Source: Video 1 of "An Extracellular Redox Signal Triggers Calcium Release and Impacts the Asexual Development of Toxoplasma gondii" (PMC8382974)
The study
The authors add hydrogen peroxide or other compounds to human foreskin fibroblasts infected with T. gondii tachyzoites and film live parasites carrying genetically encoded calcium or redox sensors.

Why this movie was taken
It follows one infected vacuole of RH-strain parasites expressing GFP and the calcium sensor jRCaMP1b (separated by a T2A peptide) in the cytosol. Left panel: GFP (green), the reference used to tell movement from calcium signal. Middle: jRCaMP1b (red, brighter when calcium rises). Right: merge. The fibroblasts are not labelled. Live widefield imaging, 60x oil objective, 37°C, MOI 1. 100 µM hydrogen peroxide is added at 1:06 and 1 µM A23187, a calcium ionophore, at 6:51. The printed clock (min:s) runs from 00:00 to 09:33; the file has 192 frames, so about 3 s between frames (methods state acquisition every second). Scale bar 5 µm.

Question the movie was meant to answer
Do the calcium signal and the behaviour of the intracellular parasites change during the recording, and if so, when relative to each addition?

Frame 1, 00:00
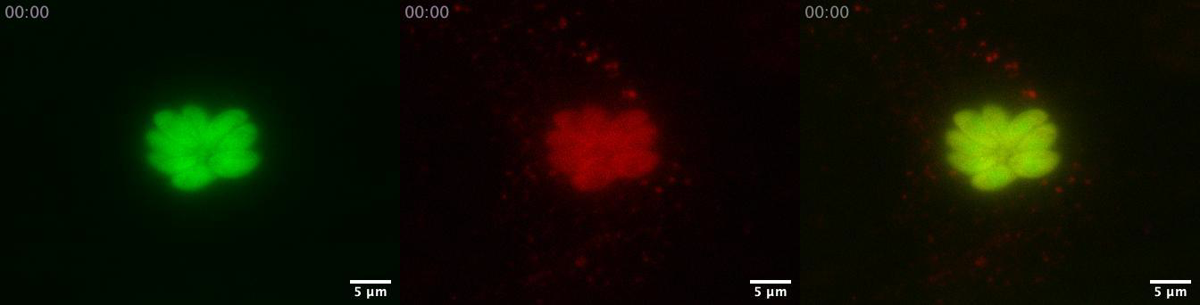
These Toxoplasma tachyzoites are resting and still replicating together inside one parasitophorous vacuole, the membrane-bound compartment they built in an unlabelled fibroblast. They form a rosette of plump, tightly packed cells, with about eight visible in this plane. Rosettes arise because daughters bud synchronously inside each mother and stay joined at their basal ends through the residual body, with apical ends pointing outward.

Tachyzoites keep cytosolic calcium low by pumping it into the ER and other stores and out across the plasma membrane. In other work, a calcium rise activates calcium-dependent kinases, which trigger microneme secretion, including a pore-forming protein that breaches the vacuole, and actomyosin gliding; the parasites then egress. The experiment asks whether hydrogen peroxide, an oxidant that can cross membranes, changes calcium and behaviour. The ionophore A23187, which carries calcium across membranes, then tests whether sensor and parasites can still respond.

Before either addition, jRCaMP1b is dim and even across all the parasites, consistent with resting calcium, though one intensiometric frame sets only a baseline. GFP fills the same cell bodies and shows an intact, compact rosette. The sensor-channel specks outside the vacuole lack GFP, so they are probably autofluorescent host granules such as lysosomes, not parasites.

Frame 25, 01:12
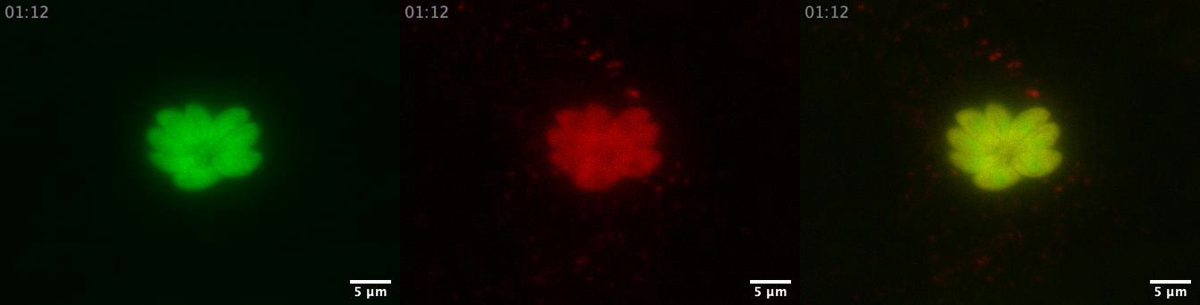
The tachyzoites stay still through the whole pre-addition minute and for the first 6 s after hydrogen peroxide. jRCaMP1b shows no flash or wave in any parasite, and the rosette keeps its outline, with no cell twisting, extending or sliding past its neighbours. Extrusion and store uptake are therefore keeping calcium below anything that launches egress.

The baseline is not flat, however. jRCaMP1b gains about 7% against GFP between 00:12 and 01:03, in the whole vacuole and before any oxidant is present. This could be a slow calcium rise provoked by illumination or handling, or a drift of the fluorophores themselves; jRCaMP1b does not photoswitch under blue light (PMC4846379), so simple photoactivation is unlikely. Any later rise after peroxide has to be judged against this drift. Six seconds is too short to judge the oxidant, which must still mix and cross host, vacuole and parasite membranes against catalase and peroxiredoxins.

The merge also shows a rounded zone within several parasites where GFP is strong relative to jRCaMP1b. These are probably nuclei: small GFP, freed by the T2A peptide, diffuses through nuclear pores, while the larger sensor stays mostly cytosolic. They therefore reflect protein distribution, not local low calcium.

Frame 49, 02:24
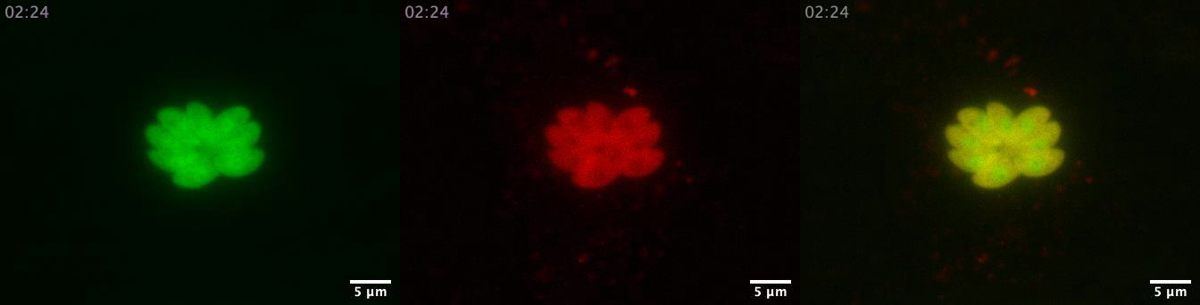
The tachyzoites show no distinct calcium response to hydrogen peroxide yet. Over the 78 s after the addition jRCaMP1b gains about 10% against GFP in all visible parasites together, but the slope, about 9% per minute, is hardly steeper than the 7% per minute already running before the oxidant arrived. The apparent step just after 02:00 lifts GFP too, as a small focus shift sharpens the cells, so it is not calcium. Host granules do not brighten, which argues against stronger illumination.

A slow ramp that began earlier cannot be credited to peroxide. A small oxidant effect, through thiol oxidation of the SERCA pump or of release channels, could still be hidden in it, but the movie does not show one. In other work rosette mates share cytosol through the residual body, and soluble GFP equilibrates between them in about a minute (PMC5477499); this could even out small differences, but a drift of the sensor would look equally uniform.

The rosette keeps its arrangement, without twisting or gliding, so motility has not visibly switched on. The presumed nuclear zones stand out more as the cells sharpen and the sensor-filled cytosol brightens, supporting the earlier reading.

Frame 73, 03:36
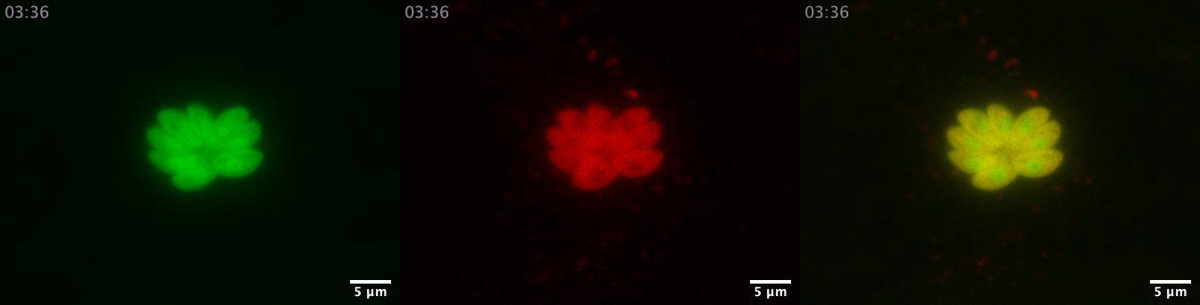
The tachyzoites remain quiescent two and a half minutes after hydrogen peroxide. Over these 72 s jRCaMP1b gains only about 4%, and about 6% relative to GFP, in all visible parasites together, while GFP dims by about 2% and the host granules fade. Stronger illumination would lift all three, so it is not the cause.

This is the same slow drift that was present before the oxidant, now running slightly more slowly, so it gives no evidence that peroxide has raised calcium. If part of it is real calcium, extrusion and store uptake are nearly matching a slightly larger leak, and the level stays too low to engage enough of the calcium-dependent kinases for secretion and gliding. GFP bleaching, and oxidation or pH acting on the sensor, remain possible contributors.

No parasite has flashed and the rosette is unchanged, so the oxidant has triggered neither runaway store release nor motility in this vacuole.

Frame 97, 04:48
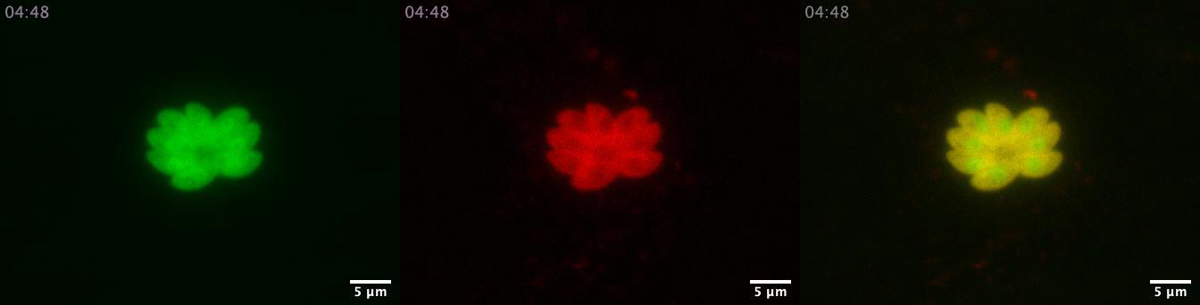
The tachyzoites stay at rest while the slow upward drift of jRCaMP1b continues. The sensor gains about 9% in every visible parasite over these 72 s, but GFP within the cell bodies also gains about 4% as the image sharpens, so roughly half of the gain is focus. Relative to GFP the increase is only about 4%, slower than before peroxide was added, while the host granules fade.

A decelerating drift that started before the oxidant does not look like cumulative damage to calcium handling, which should steepen as antioxidant capacity is used up and pump thiols are oxidised. Neither does it look like sudden opening of store channels, which would give a fast spike. A small real leak, or a pH or oxidant effect on the sensor, cannot be excluded.

The rosette keeps its outline 3 min 42 s after peroxide, with no twisting or gliding, and GFP stays inside the cell bodies, so the parasites show no gross leakage. Calcium is therefore probably still below what egress needs.

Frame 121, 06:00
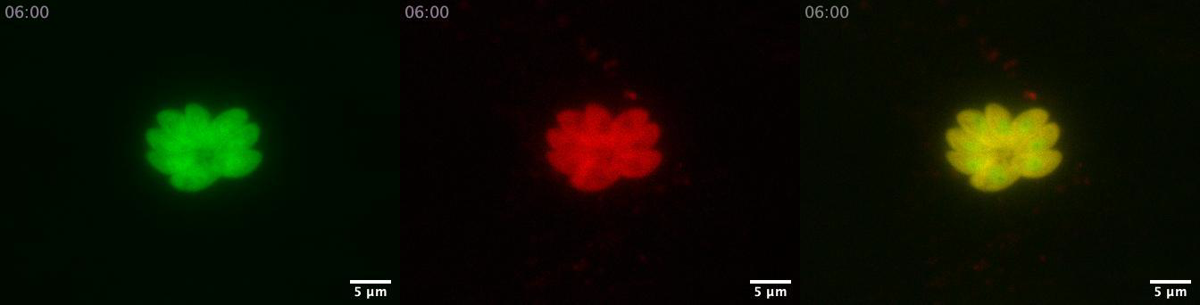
The tachyzoites' calcium signal has levelled off, nearly 5 min after hydrogen peroxide. jRCaMP1b is highest at about 05:12–05:24, then slips back by about 3% in the visible parasites. GFP also dims by about 4% over the interval, so relative to GFP the sensor gains only about 2% and is flat from about 05:24.

The drift that began before the oxidant has therefore nearly run its course without turning into a calcium surge. That pattern would fit a slow settling of the fluorophores under illumination, or of the parasites to imaging conditions. It would equally fit a small calcium shift in which faster extrusion and store uptake come to match a slightly larger leak. Peroxide consumption by host and parasite catalase and peroxiredoxins could have limited any oxidant effect.

The rosette is still compact and motionless, with GFP held inside the cells, so the oxidant has not triggered visible motility or egress. Whether these parasites can still mount a full calcium response remains untested until A23187 arrives at 06:51.

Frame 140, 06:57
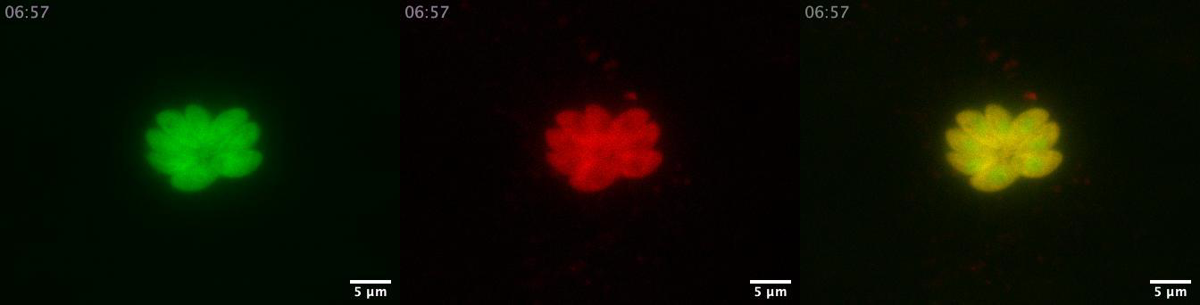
The tachyzoites have not yet clearly responded to A23187, 6 s after its addition. Through 06:54 they hold the plateau, with jRCaMP1b sagging slightly alongside GFP. At 06:57 the sensor is about 1% above the plateau, while GFP is level; that is no larger than the scatter between frames, so it cannot be called a calcium rise.

The delay is expected. The ionophore must mix through the medium and partition into host, vacuole and parasite membranes before it can exchange calcium for protons, empty stores such as the ER and admit calcium from outside faster than pumps remove it. A response within these few seconds could also be too small for this sensor to resolve at one frame every 3 s.

The rosette has not moved, and no parasite twists or glides. Almost 6 min of peroxide has thus produced neither a calcium surge nor visible motility in this vacuole, which makes it a clear starting point for judging the ionophore.

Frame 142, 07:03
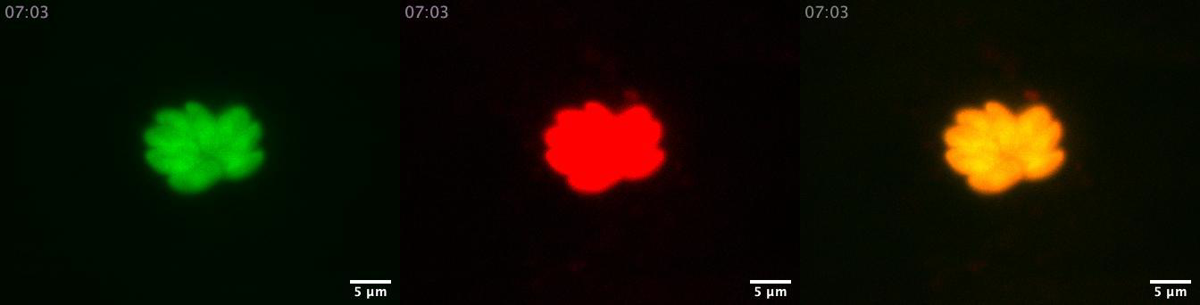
The tachyzoites' cytosolic calcium surges 9–12 s after A23187. jRCaMP1b gains about 20% by 07:00, unequally among parasites and somewhat more toward the rosette centre, then reaches the display ceiling across most of every visible parasite by 07:03. GFP falls about 8% at 07:00, as focus shifts and the outline widens, so the sensor's gain there cannot be movement. By 07:03 GFP has itself risen about 14% above its 06:57 level, far less than the sensor, and the host granules do not brighten, so illumination does not explain the jump. Saturation hides the true peak.

This steep acceleration fits ionophore-driven flux overwhelming the pumps, probably amplified by release from the parasites' own stores. The GFP gain could be alkalinisation of the cytosol, because A23187 moves protons out as calcium comes in and GFP brightens at higher pH; focus may contribute. The brighter centre at 07:00 could mean an earlier rise at the basal ends, but overlapping cells there could look the same.

The parasites' sensor and calcium stores or entry routes therefore still work after peroxide. No parasite glides or leaves; calcium has surged before any clear motility.

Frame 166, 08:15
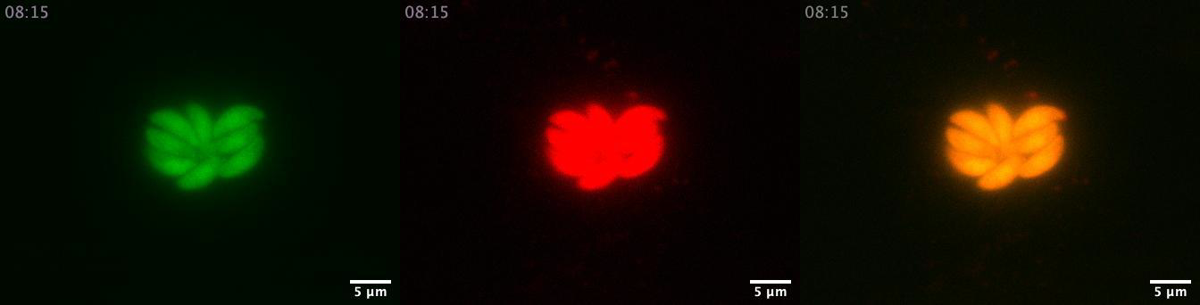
The tachyzoites turn high calcium into movement in two steps. The first comes 40–50 s after A23187: between about 07:30 and 07:42 the plump cells become slender and distinct, gaps open between them, and the parasite at the rosette's notched base tilts and narrows. Refocusing contributes, but that tilt suggests that the parasites are also stiffening, reshaping or loosening from one another. They then lie almost still until the second step, at 08:12–08:15, when one peripheral parasite extends and bends its outer, presumably apical, end and the basal parasite elongates. In other work, calcium-dependent kinases drive conoid extrusion, microneme secretion and actomyosin motility, and the delay after the surge fits that sequence.

Most of the sensor image stays at the display ceiling, and the unsaturated rims keep more than twice their pre-ionophore brightness relative to GFP, so calcium remains high rather than spiking briefly.

GFP first brightens, to about 20% above its earlier level by 07:06–07:15, and then fades steadily until about 07:45 to slightly below where it started. A transient pH change is possible, with focus and bleaching contributing. Cell edges stay sharp, arguing against gross lysis. The rosette holds together, with no parasite leaving yet.

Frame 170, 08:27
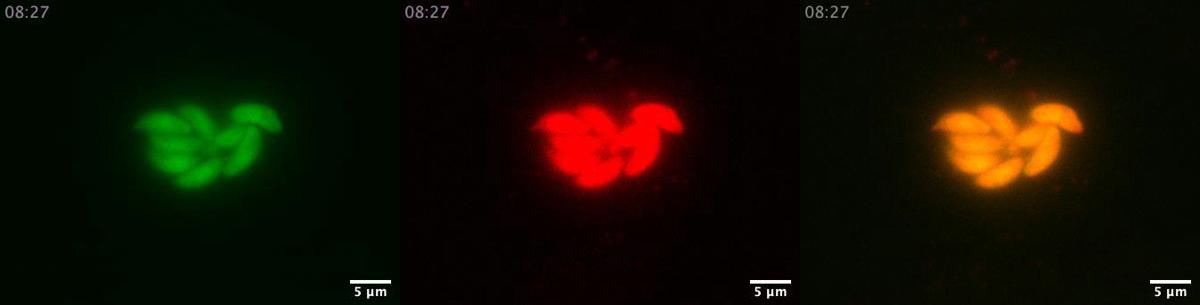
The tachyzoites have now begun active movement, and the rosette is coming apart from its edges, about 95 s after A23187. The peripheral parasite that was bending at 08:15 slides steadily outward, its leading end advancing about 2 µm in 12 s along a curved path. A parasite on the opposite side joins in at 08:21–08:24, pushing out a tapered tip. Host granules stay put, so this is not drift.

Gaps widen at the rosette centre and between neighbours, which suggests that basal links through the residual body are stretching or breaking. The staggered starts, despite a shared calcium surge, suggest that each parasite engages its motor separately. In other work, RH tachyzoites gliding through Matrigel average about 0.6 µm/s, with bursts to about 2 µm/s (PMC3906025), so this slower advance probably reflects confinement or remaining attachments.

jRCaMP1b is still very bright, although less of the image sits at the display ceiling as the cells separate, and GFP stays inside sharp-edged cells. The unlabelled vacuole membrane could be stretched or already breached; no parasite has fully left the group.

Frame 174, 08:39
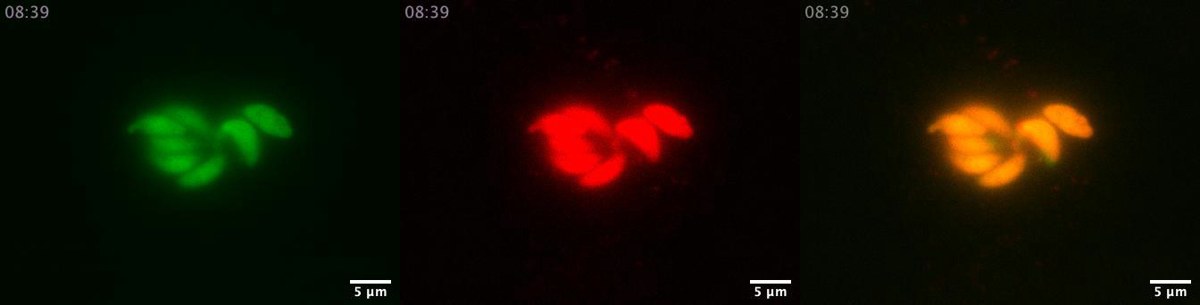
The tachyzoites are breaking the rosette into separate cells, and a second parasite has switched to fast movement. The outermost parasite advances little more than 1 µm, mostly before 08:33, then nearly stalls. A notch in its flank could mean that it is squeezing through a tight opening, perhaps in the vacuole or host membrane, but neither is labelled. By 08:39 a clear gap separates it from its neighbour.

That neighbour barely moves until 08:33, then pivots, curling into an arc by 08:39 and lying over the smaller parasite beside it, so that the overlap looks brighter. Its far end swings outward but carries a GFP-only fringe, while a faint sensor-only edge marks the end facing the rosette; because the channels are exposed in turn, the inner end is probably leading. A similar GFP-only fringe on the inner end of a central parasite hints that it too is starting to move, away from the outermost one.

The opposite parasite keeps its narrow tip extended without progressing. Such bursts and stalls support independent motor activation against remaining attachments, while jRCaMP1b stays far above its pre-ionophore level in all visible parasites. No parasite has yet travelled clear of the group.

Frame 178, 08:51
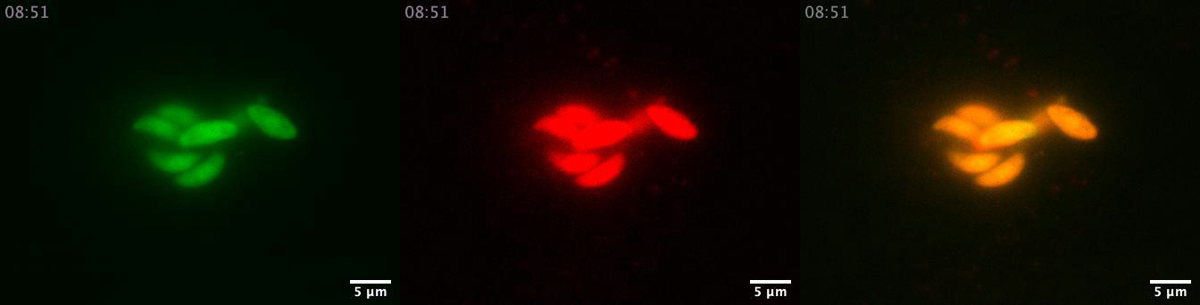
Two minutes after A23187, the tachyzoites reach true gliding speed, but the movement rearranges the group more than it empties the vacuole. One of the stacked central parasites slips away between 08:39 and 08:45: its inner end draws back, with a GFP-only trailing fringe, until only a gap is left, so it heads out on the side opposite the outermost parasite. It probably moved out of focus rather than lysed, since its neighbours stay intact.

The curled neighbour holds nearly still until 08:45, then drives inward into that gap, its front advancing about 3 µm in the last 3 s. GFP-only and sensor-only fringes mark its trailing and leading ends. As it leaves, it uncovers a dim, blurred body behind the outermost parasite, just where the smaller parasite had been overlain, so this is most likely that parasite, now tilted or out of focus. A faint spot beside the outermost parasite may be its far tip.

Inward travel suggests that each parasite follows its own apical end, with basal links broken. The outermost parasite barely advances while its flank notch smooths out, which would fit release from a constriction. jRCaMP1b remains high in both moving and resting cells.

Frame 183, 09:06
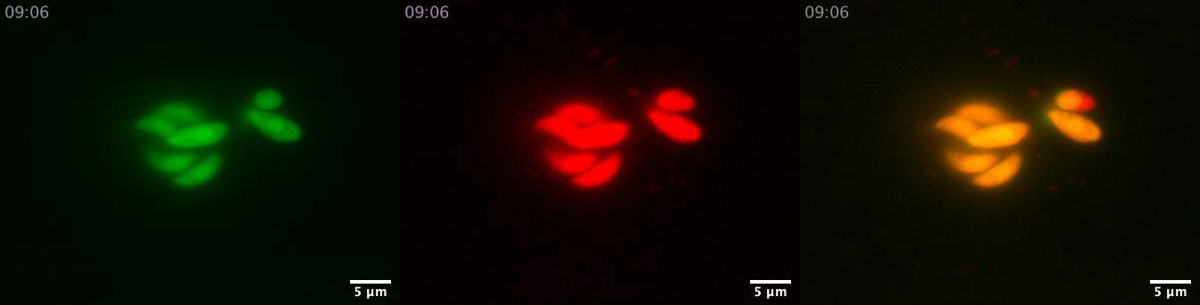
A second tachyzoite follows the outermost one away from the rosette, about 2 min 15 s after A23187. A small round tip, faint at 08:51, becomes distinct beside the outermost parasite by 08:57 and widens through 09:03, while the blurred body behind that parasite shrinks. By 09:06 the tip has become a plump cell and the blurred body has nearly gone. Signal passing from one to the other shows that the two are most likely one parasite, probably the smaller cell that the inward glider had covered; the central parasite that slipped away earlier was heading the other way.

This slow emergence and sudden release would fit a parasite forcing itself, apical end first, through a narrow opening in the vacuole or host membrane, though one climbing into focus could look similar. At 09:06 its front advances about 2 µm between the two channel exposures, leaving a sensor-only leading end and a faint GFP-only trace where the blurred body had been.

The outermost parasite barely advances, and the inward glider stalls, then drifts back slightly. The remaining parasites stay clustered although their sensor signal relative to GFP matches that of the escapers, so high calcium permits movement without synchronizing it.

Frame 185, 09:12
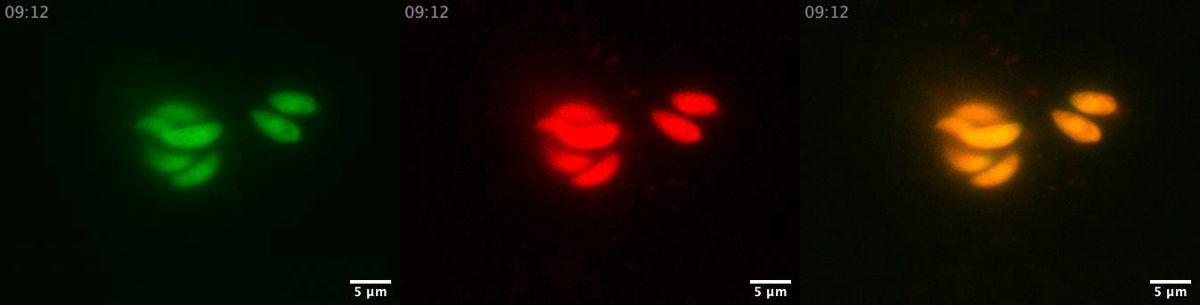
The second escaping tachyzoite completes its emergence and overtakes the outermost one, so two whole parasites now lie side by side, separated from the rosette by about 4 µm. Its front advances roughly 2.5 µm from 09:06 to 09:09 while its rear hardly moves, revealing an elongated body about 6 µm long. By 09:12 the front has slowed to about 0.5 µm and the rear has followed by about 1 µm. This sequence would fit the apical end pulling through a narrow opening before the rear comes free, but a tilted cell levelling into focus could look similar. The blurred trace behind the pair is gone, strengthening the idea that it was this parasite.

The inward glider resumes, its trailing end retreating about 1 µm, while the outermost parasite stays put. These alternating bursts and pauses again point to independent motor control under sustained high calcium: where the sensor is below the display ceiling, its brightness relative to GFP is the same in the escapers and in the cluster. Without host or vacuole labels, separation from the rosette does not yet prove exit from the host cell.

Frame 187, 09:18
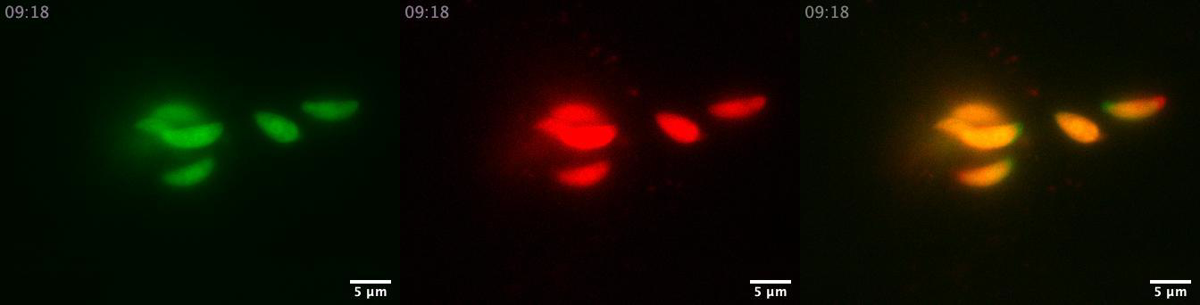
The tachyzoites are now dispersing in opposite directions, about 2 min 25 s after A23187. The leading escaper advances about 2 µm by 09:15, then 4 µm by 09:18, a true gliding speed of just over 1 µm/s, with a sensor-only leading tip. At 09:15 it is pinched into a sharp rear and a dimmer, blurred front; by 09:18 it is smooth and slender. A body deforming as it squeezes through a tight opening, perhaps in the host plasma membrane, would fit, but a twisting cell tilting through focus could look similar.

On the far side of the rosette, a lower parasite leaves too: its sensor image is ahead of its GFP image at 09:15, and by 09:18 only faint haze remains along that path. It therefore probably glided out of focus rather than lysed. Its crescent-shaped neighbour then shifts about 1 µm the same way.

The other escaper barely moves, and the inward glider only rocks. jRCaMP1b stays high in the visible parasites, so motility remains individually timed.

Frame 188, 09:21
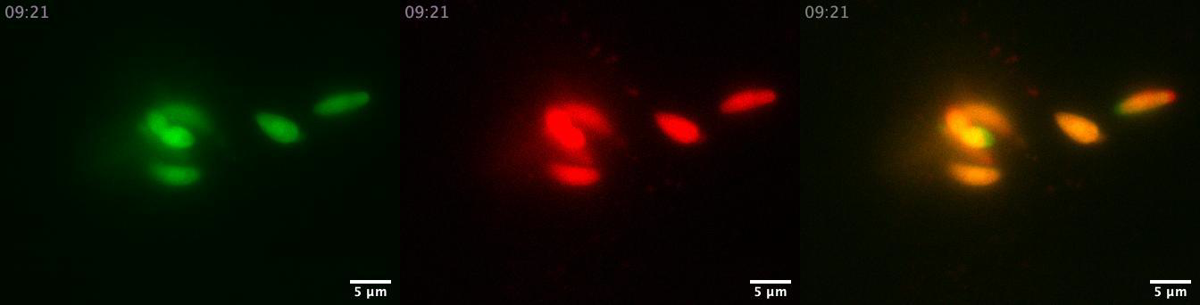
The tachyzoite that had been gliding inward resumes its run, now deeper into the remnant of the rosette. Its trailing end draws back almost 4 µm in 3 s, just over 1 µm/s, after only rocking before 09:18. A GFP-only fringe still marks that end, so it was moving between channel exposures. The cell looks shorter and turns obliquely, probably curving around its neighbours or tilting through focus rather than contracting. The upper parasite is exposed as a blurred arc, either bending actively or pushed aside.

The crescent-shaped parasite slides another 1.5 µm or so away from the escapers and straightens, but its channels now overlap, suggesting a pause. The leading escaper moves another 1.5 µm or so, about half its previous speed, with a sensor-only tip still in front and a smooth, unpinched body. Its companion stays put.

Motility therefore still comes in individual bursts and pauses under high calcium. Most of the sensor image is now below the display ceiling, and jRCaMP1b relative to GFP differs by only about 5% between the escapers and the remnant, so large calcium differences do not explain which parasites move.

